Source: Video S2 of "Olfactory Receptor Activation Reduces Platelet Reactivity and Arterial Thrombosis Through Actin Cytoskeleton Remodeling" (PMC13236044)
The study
The authors screened for non-odorant compounds that activate OR2L13, an olfactory receptor found on human platelets (mouse counterpart Olfr168), and test what one of them, CCF0054500, does to platelets, clotting and bleeding in human blood and in mice.

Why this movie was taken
It is one of a pair of intravital microscopy videos, one from a vehicle-treated and one from a CCF0054500-treated FVB/NJ mouse (5 mg/kg intraperitoneally, daily for 3 days). An arteriole in the cremaster muscle of a living mouse is injured with a laser and filmed. Green reports platelets and red reports fibrin; the grey image shows the tissue and vessel. Single panel. This is probably the CCF0054500-treated animal, but the file has no caption or label in the frames shown, so the treatment is not certain. Frame interval, total duration and the moment of injury are not stated, and no clock or scale bar is visible in the frames shown.

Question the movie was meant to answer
After laser injury of the vessel in a treated mouse, do platelets and fibrin accumulate, where, how much, and how does each signal change over time?

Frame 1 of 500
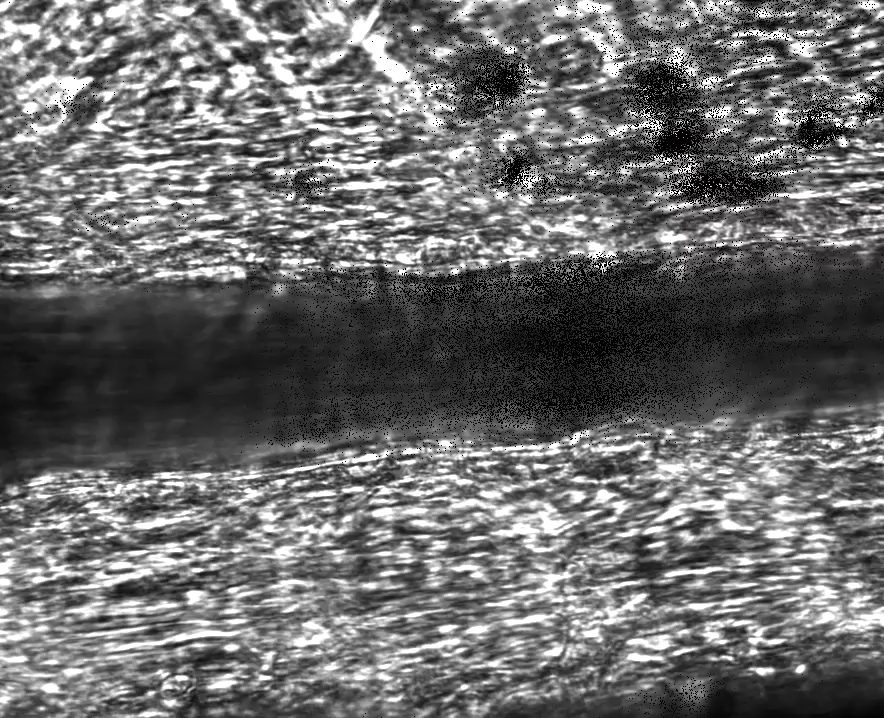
A cremaster arteriole carries blood between skeletal muscle fibres, its endothelium keeping platelets quiet with nitric oxide, prostacyclin and surface anticoagulants. Here the lumen is a broad dark band, probably because haemoglobin in packed red cells absorbs light; faint streaks along its axis fit flowing blood, though one frame cannot prove flow. Muscle fibres flank both walls, and part of what may be another vessel lies at the tissue edge.

In other studies of this model, laser injury activates the endothelium and triggers local thrombin generation. Thrombin activates platelets through their receptors and converts fibrinogen to fibrin, so the two markers report linked but separable arms of haemostasis: platelet recruitment and coagulation. The experiment asks whether a compound that activates OR2L13 in human platelets, and presumably Olfr168 in mice, alters either arm. Earlier work with another OR2L13 ligand linked the receptor to cAMP signalling and platelet restraint, so a smaller or less stable platelet mass is a reasonable prediction if this mouse was treated.

At present the vessel looks uninjured and open: neither platelet nor fibrin signal is evident, both walls are continuous, and no mass narrows the lumen. The black speckling is probably a channel-overlay effect, not cells. Injury may not yet have occurred, or its response is still undetectable.

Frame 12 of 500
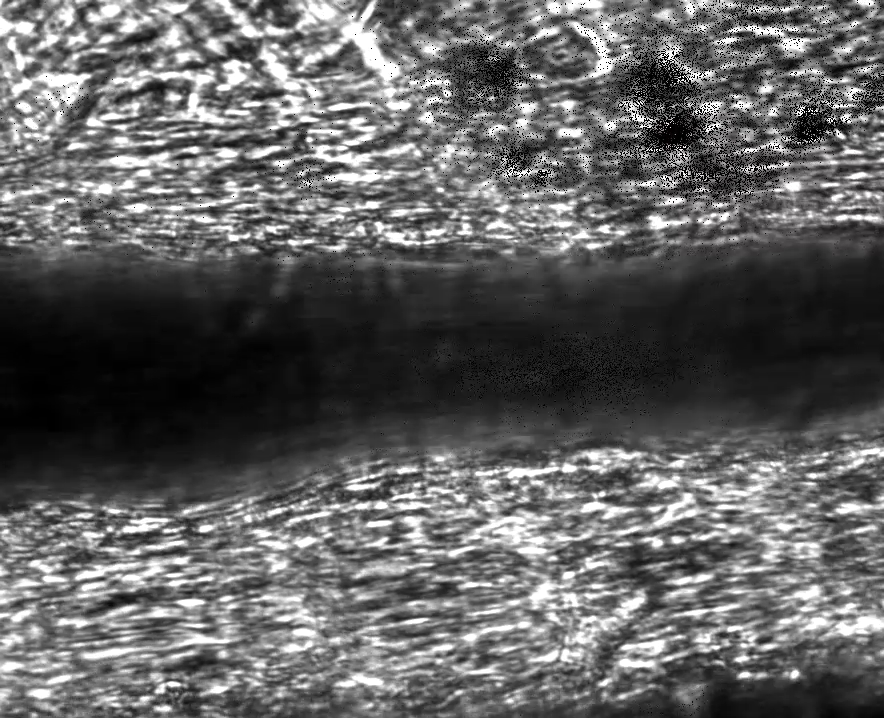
The arteriole is widening before any clot is visible. Both walls move outward step by step, and the lumen gains roughly 40% in width at one end of the segment and about a quarter to a third at the other, but little in the middle. The muscle on either side moves apart only slightly while the tissue beside the vessel is pushed aside, so drift cannot explain this, though a focus change may add to it. The lumen also darkens, as expected if a deeper column of red cells absorbs more light.

The likeliest cause is relaxation of arteriolar smooth muscle, either as spontaneous vasomotion or in response to endothelial nitric oxide or prostacyclin. Raised pressure stretching the wall passively would look similar, and the uneven widening suggests that tone or stiffness differs along the segment. Nothing here ties the dilation to the compound or to injury.

Neither platelets nor fibrin have accumulated detectably, so the haemostatic response still reads as baseline.

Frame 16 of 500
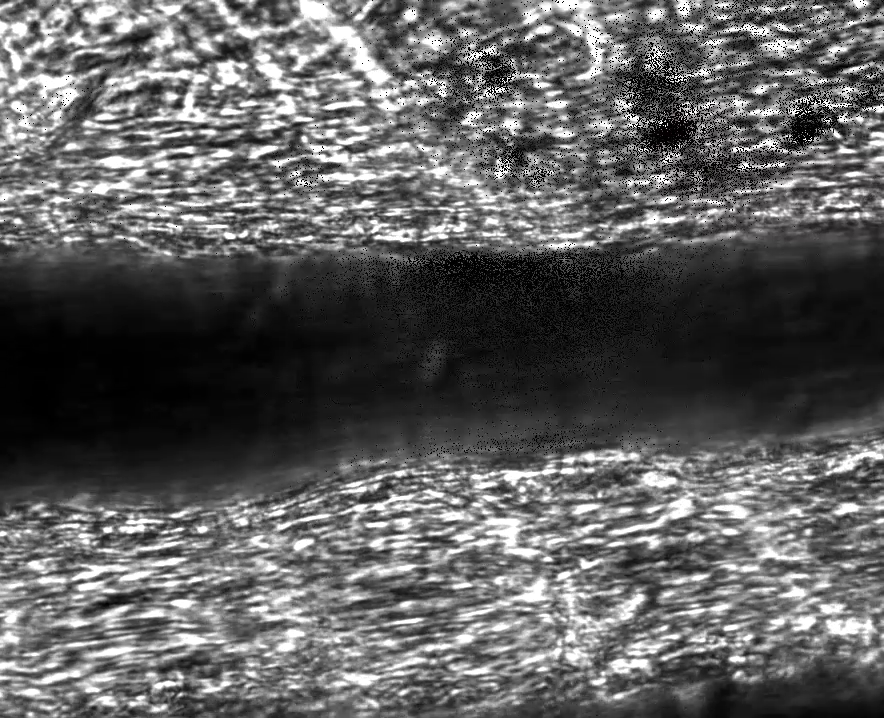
The arteriole has stopped widening and holds its new calibre: both walls stay nearly in place, and the lumen remains wider at one end. Smooth-muscle tone has probably settled for now, which fits a vasomotor shift better than progressive damage. Neither wall shows a break, leak or attached mass.

What changes is a fine dark stippling inside the lumen. It lies mid-stream at first, shifts, almost vanishes, then returns beneath one wall and is denser there by the end. I earlier called the speckling an overlay effect. It may be one that also marks very weak fluorescence near the display threshold, for instance labelled platelets passing out of focus. Its coming and going argues for transit or noise rather than firm adhesion. The final patch along the wall could be an early platelet response, but only persistence there would show it. A small pale body in the lumen, distinct only at the end, could be a passing blood cell.

No clear platelet or fibrin deposit is present, so neither injury nor a drug effect can be inferred yet.

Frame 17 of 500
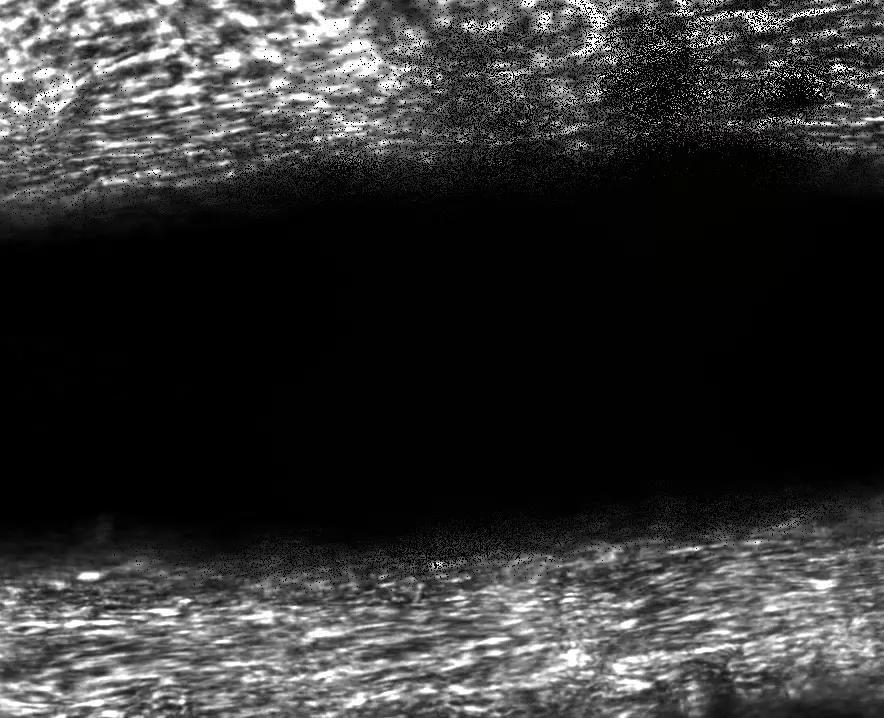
The arteriole appears to widen abruptly: in one frame step the dark band roughly doubles in width at mid-segment and gains about 60% toward one end, covering where both walls had been. Muscle landmarks identify the same field and move outward far less than the vessel edges. This is too large for the earlier vasomotor drift unless the interval was long, because smooth muscle usually relaxes over seconds.

A change of focal plane is probably a major contributor: the walls lose their crisp edges, and the lumen's faint streaks and pale body vanish into uniform black. True dilation, or red cells leaking beside the wall after a laser hit, could also darken this zone, but no breach, escaping jet or moving cells are visible.

The stippled patch I considered a possible early platelet response has not persisted; stippling now follows both margins and spreads into muscle, favouring an overlay effect. Neither platelet nor fibrin signal is evident, so injury remains unproven.

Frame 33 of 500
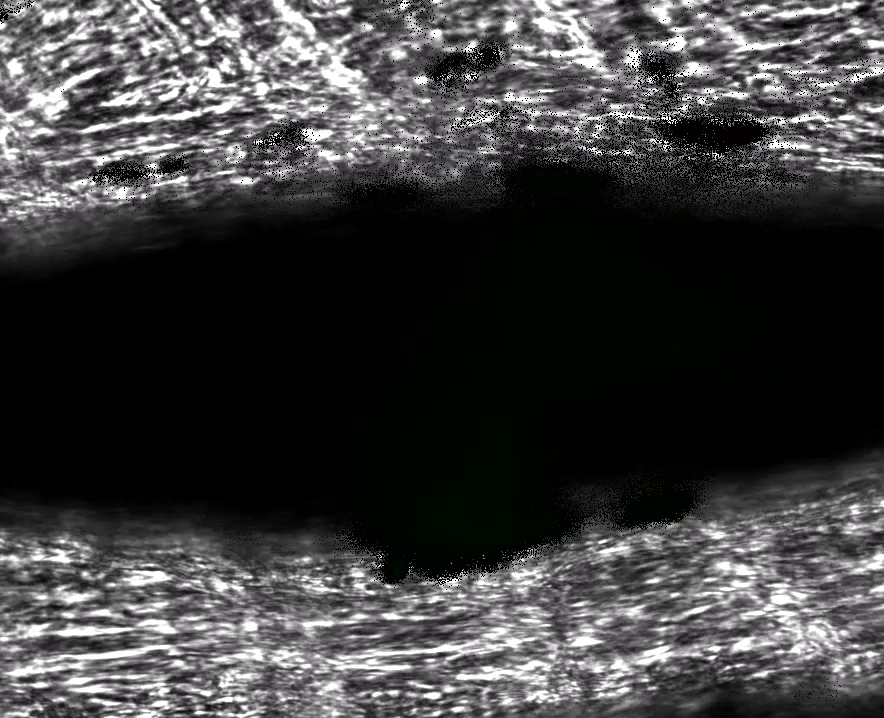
Platelets have probably begun to collect at one wall, the first sign of a haemostatic response. A very faint, diffuse platelet signal appears mid-segment from about frame 19, spreads across the lumen by frames 21 to 24, and by frame 31 is strongest beside the lower wall. Over the next two frames part of this glow lies apart, farther along the vessel and toward the opposite side, while the rest narrows and stays at the wall. This fits local recruitment with some loosely held platelets already being carried off, though so blurred a signal could also include passing platelets out of focus. Endothelial injury with local thrombin generation would explain it, although no laser hit is visible. No fibrin signal is evident.

The scalloped black bulge along this wall coincides with the platelet signal, so it is probably weak fluorescence replacing the grey image, not a wall breach or blood leak. The same effect may explain the smaller patches at both walls and in muscle, some of which may be background. Away from the bulge, the lumen narrows slightly as the tissue sharpens, so much of frame 17's widening was probably focus and overlay. Weak signal this early cannot show whether the compound acts.

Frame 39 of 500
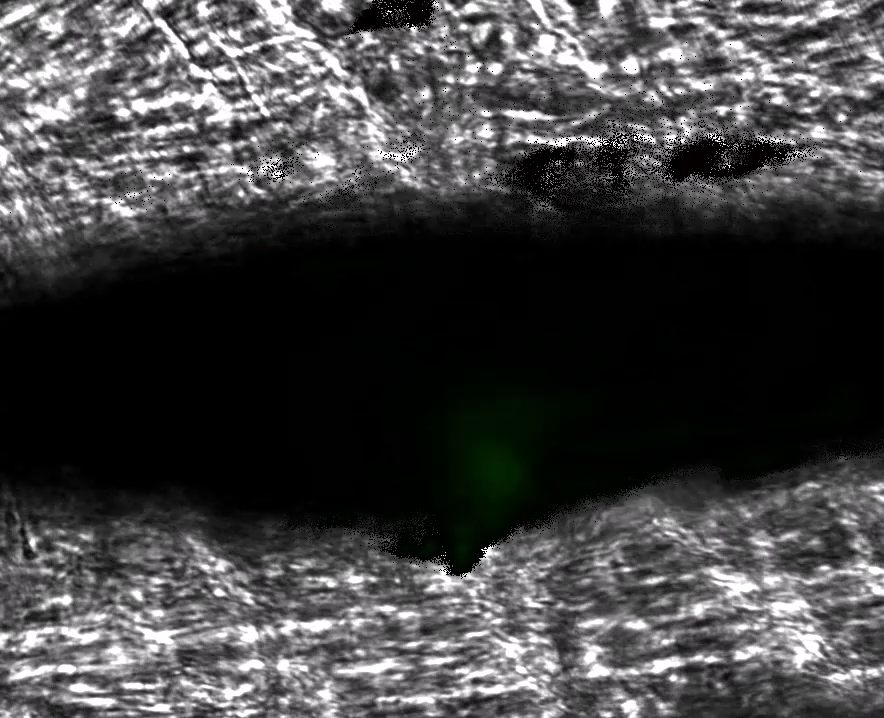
Platelets are now clearly accumulating at one spot on the lower wall, which makes local injury there more likely. The diffuse platelet signal of frame 33 gathers into a compact plume that stays in place and brightens, rooted in a small notch in the wall and reaching roughly a third of the way across the lumen. Platelets probably adhere to activated endothelium or exposed matrix, and thrombin, ADP and thromboxane then recruit more. The tissue refocuses abruptly midway, so part of the sharpening and brightening is optical. The blurred plume suggests a loose or out-of-focus mass.

Fainter platelet patches flash beside the opposite wall, each for about one frame and at widely separated places, so they are probably different passing platelets or small aggregates and not one cluster moving along that wall. The earlier broad bulge shrinks as the signal narrows, supporting an overlay effect rather than a leak.

Fibrin remains undetectable, so platelet recruitment is visible first. Without the paired vehicle movie, this says nothing about a drug effect.

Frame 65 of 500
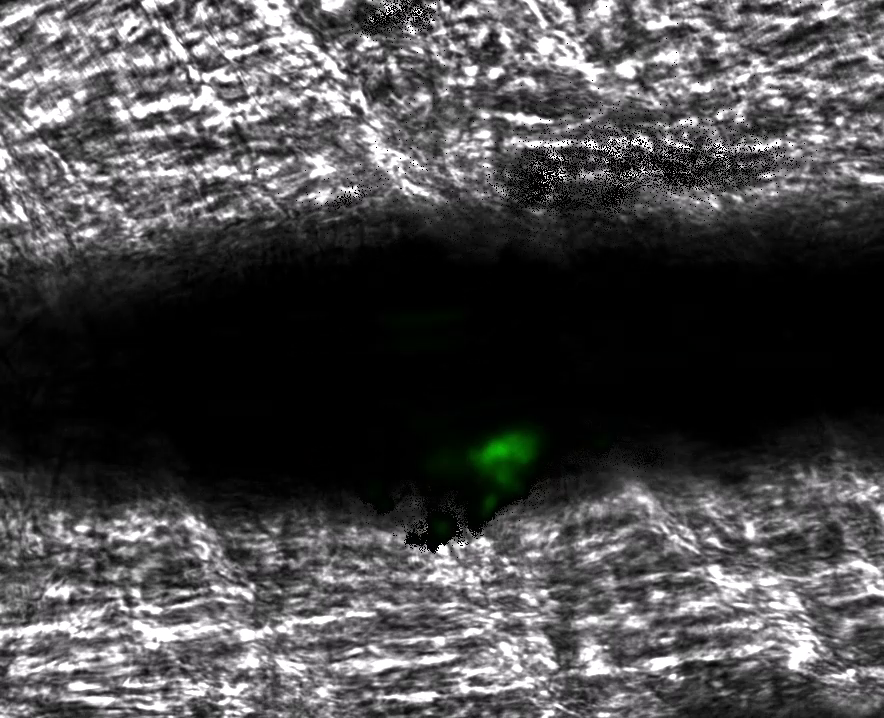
Platelets now form a firmly anchored aggregate after visibly shedding part of their first, looser mass. Once the tissue sharpens, the diffuse plume resolves into a lobed clump with an arm slanting into the lumen and a small separate platelet patch beyond its tip. The arm separates from the clump by frame 44, drifts away along the vessel through frame 47 with the small patch ahead of it, and both are gone at frame 48 while the muscle stays still. This is embolisation caught in progress, and it shows which way is downstream. The arm drifts only about a tenth of the vessel's width per frame before it vanishes, so it was probably slowed near the wall or held by a tether until shear broke it free.

The remaining clump then grows slowly and brightens in place, held by a narrow stalk at one side of the wall notch, while a fainter platelet spot persists within the notch. Recruitment therefore seems to exceed loss, probably through ADP, thromboxane and thrombin signalling and fibrinogen bridging of activated αIIbβ3. Faint patches elsewhere in the lumen come and go, as passing platelets would.

Most of the lumen stays free of aggregate, and fibrin is still undetectable. Some shedding is normal in untreated mice in this model (PMC6899896), so early shedding is not evidence of a drug effect.

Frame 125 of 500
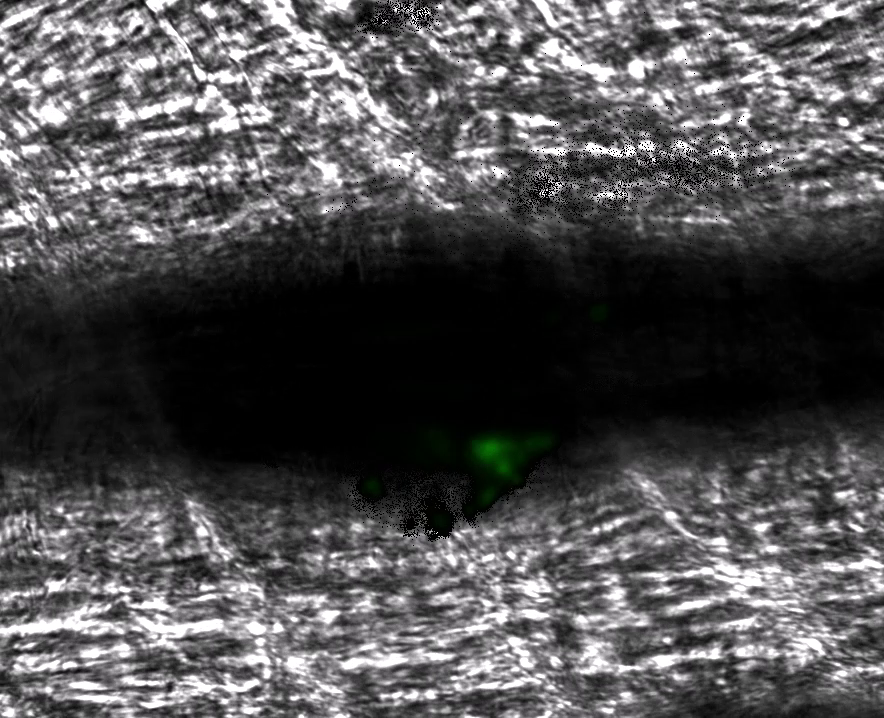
The platelet aggregate completes a second round of growth and loss. The anchored clump enlarges up to about frame 90, a large rounded lobe building at its downstream tip. From frame 88 this lobe moves farther downstream and hangs on a thinning neck, and between frames 90 and 91 it is gone, taking about two-thirds of the platelet signal and leaving a smaller, dimmer clump on the wall. A stretched neck followed by loss in one step fits embolisation under shear and not gradual disaggregation, although the freed lobe itself is not seen in the stream.

The remnant then holds its place and regains only a little area. Its core is probably held by stronger adhesion and αIIbβ3–fibrinogen bridges, with activation near thrombin strongest and the outer platelets less stable. A small platelet spot persists at the notch's other edge, suggesting a wider adhesive wall zone. Faint spots near the opposite side look like passing platelets or small aggregates.

Frame 65's net growth was therefore temporary. Fibrin remains undetectable, so coagulation is not visibly reinforcing the plug. Weak cohesion would fit platelet restraint by the compound, but vehicle comparison is needed.

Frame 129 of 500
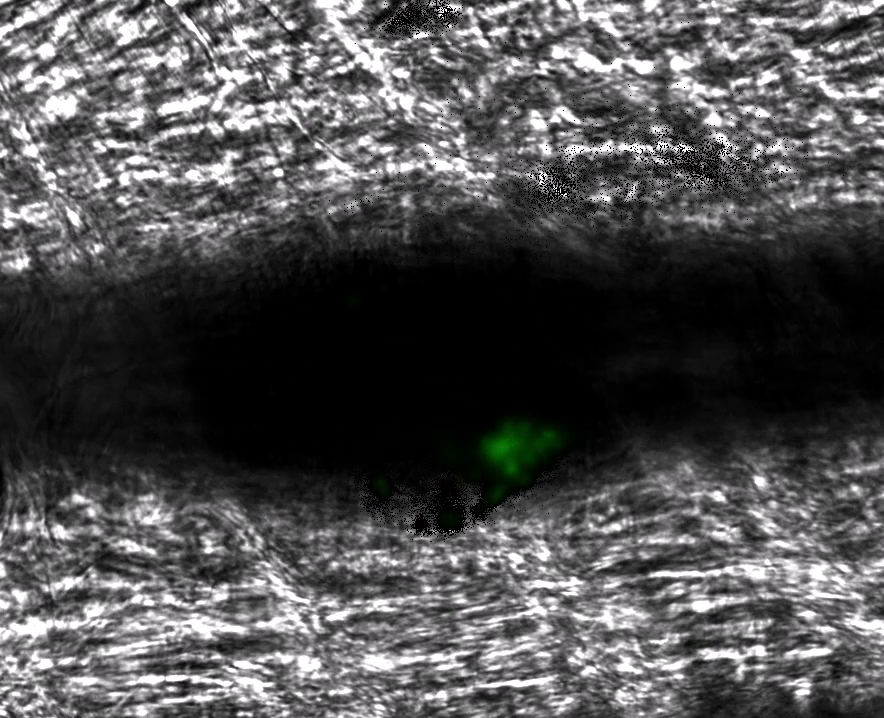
The platelet aggregate holds its anchorage and begins to fill in, with no further loss; its total signal rises by roughly a third. The gaps between its lobes close, its lumen-facing edge becomes rounder and reaches a little farther into the stream, and its signal brightens in steps over the interval. The stalk at the notch edge stays attached. This fits newly arriving platelets packing onto the anchored remnant, perhaps with some αIIbβ3-driven contraction. However, the muscle detail beside the vessel is replaced as the focal plane or tissue shifts, so part of the gain may be optical. Much of the clump's small sideways displacement follows that of the surrounding tissue, so it need not be sliding along the wall.

The weak platelet spots within the notch remain. Isolated faint spots in the lumen do not persist, consistent with passing platelets. Fibrin is still undetectable, and most of the lumen remains free of aggregate. So short a regrowth during a focus shift cannot yet be called a third cycle or linked to a drug effect.

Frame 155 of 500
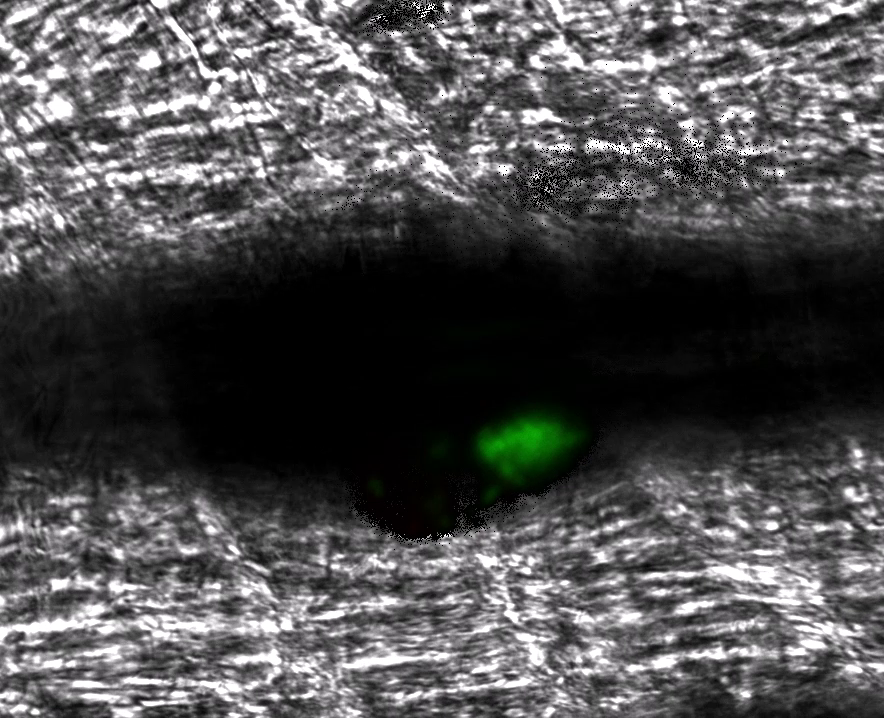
The platelet aggregate is now in a clear third growth phase, and fibrin may be appearing for the first time. The regrowth I was unwilling to call a cycle at frame 129 has continued steadily: the clump roughly doubles in both area and total signal and extends its tip along the vessel on the same, downstream side. Its lobes merge into a smoother mass, fitting new platelets filling gaps, perhaps helped by contraction. Faint platelet spots beside it come and go, so recruitment and passing traffic both continue, with no large loss.

A very weak fibrin signal emerges from about frame 140 and is just discernible by the end, deep in the wall notch rather than in the clump. If it persists, thrombin is probably cleaving fibrinogen at the injured wall, where flow dilutes it least. The notch also blackens more completely, as weak fluorescence replacing the grey image would produce. Such late, wall-confined fibrin cannot yet be attributed to the compound.

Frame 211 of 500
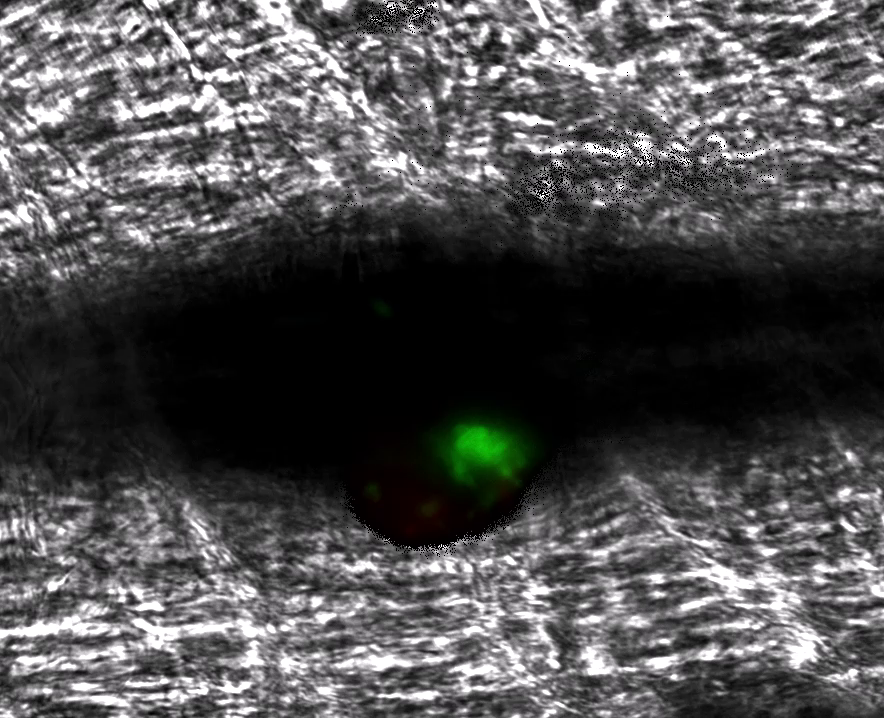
Coagulation now joins the platelet response: the faint fibrin of frame 155 persists, strengthens steadily and spreads through the wall pocket to the base of the platelet clump. Thrombin is probably cleaving fibrinogen beside the injured wall, where flow washes it away least. Fibrin stays weak and hardly enters the clump's lumen-facing part, so the two signals overlap little.

The platelet aggregate completes a third growth-and-loss cycle. It grows to about frame 164, and its downstream lobe is then pulled out along the vessel, so that by frame 167 it hangs from the anchored part by a narrow neck. At frame 168 the lobe is gone, with about two-thirds of the platelet signal, while the muscle hardly moves. Stretching and one-step loss are what embolisation under shear would produce, although the freed lobe is not seen. The ragged remnant then fills in on its upstream side, where a string of platelets had already settled, and it brightens and rounds up by frame 211, suggesting new recruitment and perhaps contraction. Platelet spots within the fibrin-positive pocket remain.

Fibrin has thus not visibly prevented shedding. Poor platelet cohesion would fit the compound's predicted action, but some shedding is normal in untreated mice in this model (PMC6899896).

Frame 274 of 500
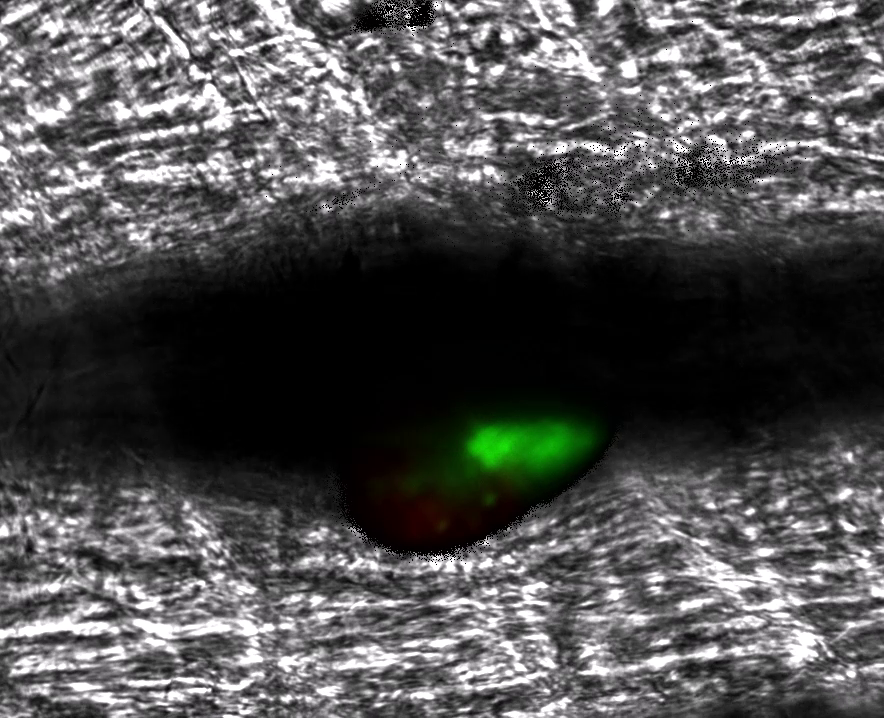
The platelet aggregate enters a fourth and larger growth phase, building its new mass mostly on the downstream side of the anchored remnant. It first brightens and fills out up to frame 232, then extends a tapering lobe along the vessel, reaching about two and a half times its starting area by frame 263. The brightest part stays at the upstream end, as expected if packed platelets form a stable core and new arrivals collect in its sheltered wake, where ADP and thromboxane are carried. Between frames 263 and 264 the tapered tip thins, with a small piece set off beyond it, and about a fifth of the platelet signal is lost in one step while the muscle stays still. Part of the tip has therefore probably embolised. Up to frame 274 the lobe fills out again into a blunt, bright shape.

Fibrin nearly triples over the same interval but remains in the wall pocket and under the clump, so thrombin's visible product builds up at the injured wall while platelets grow beyond it. Most of the lumen stays free of aggregate. Regrowth to this size shows that platelet recruitment is not blocked, whatever the treatment.

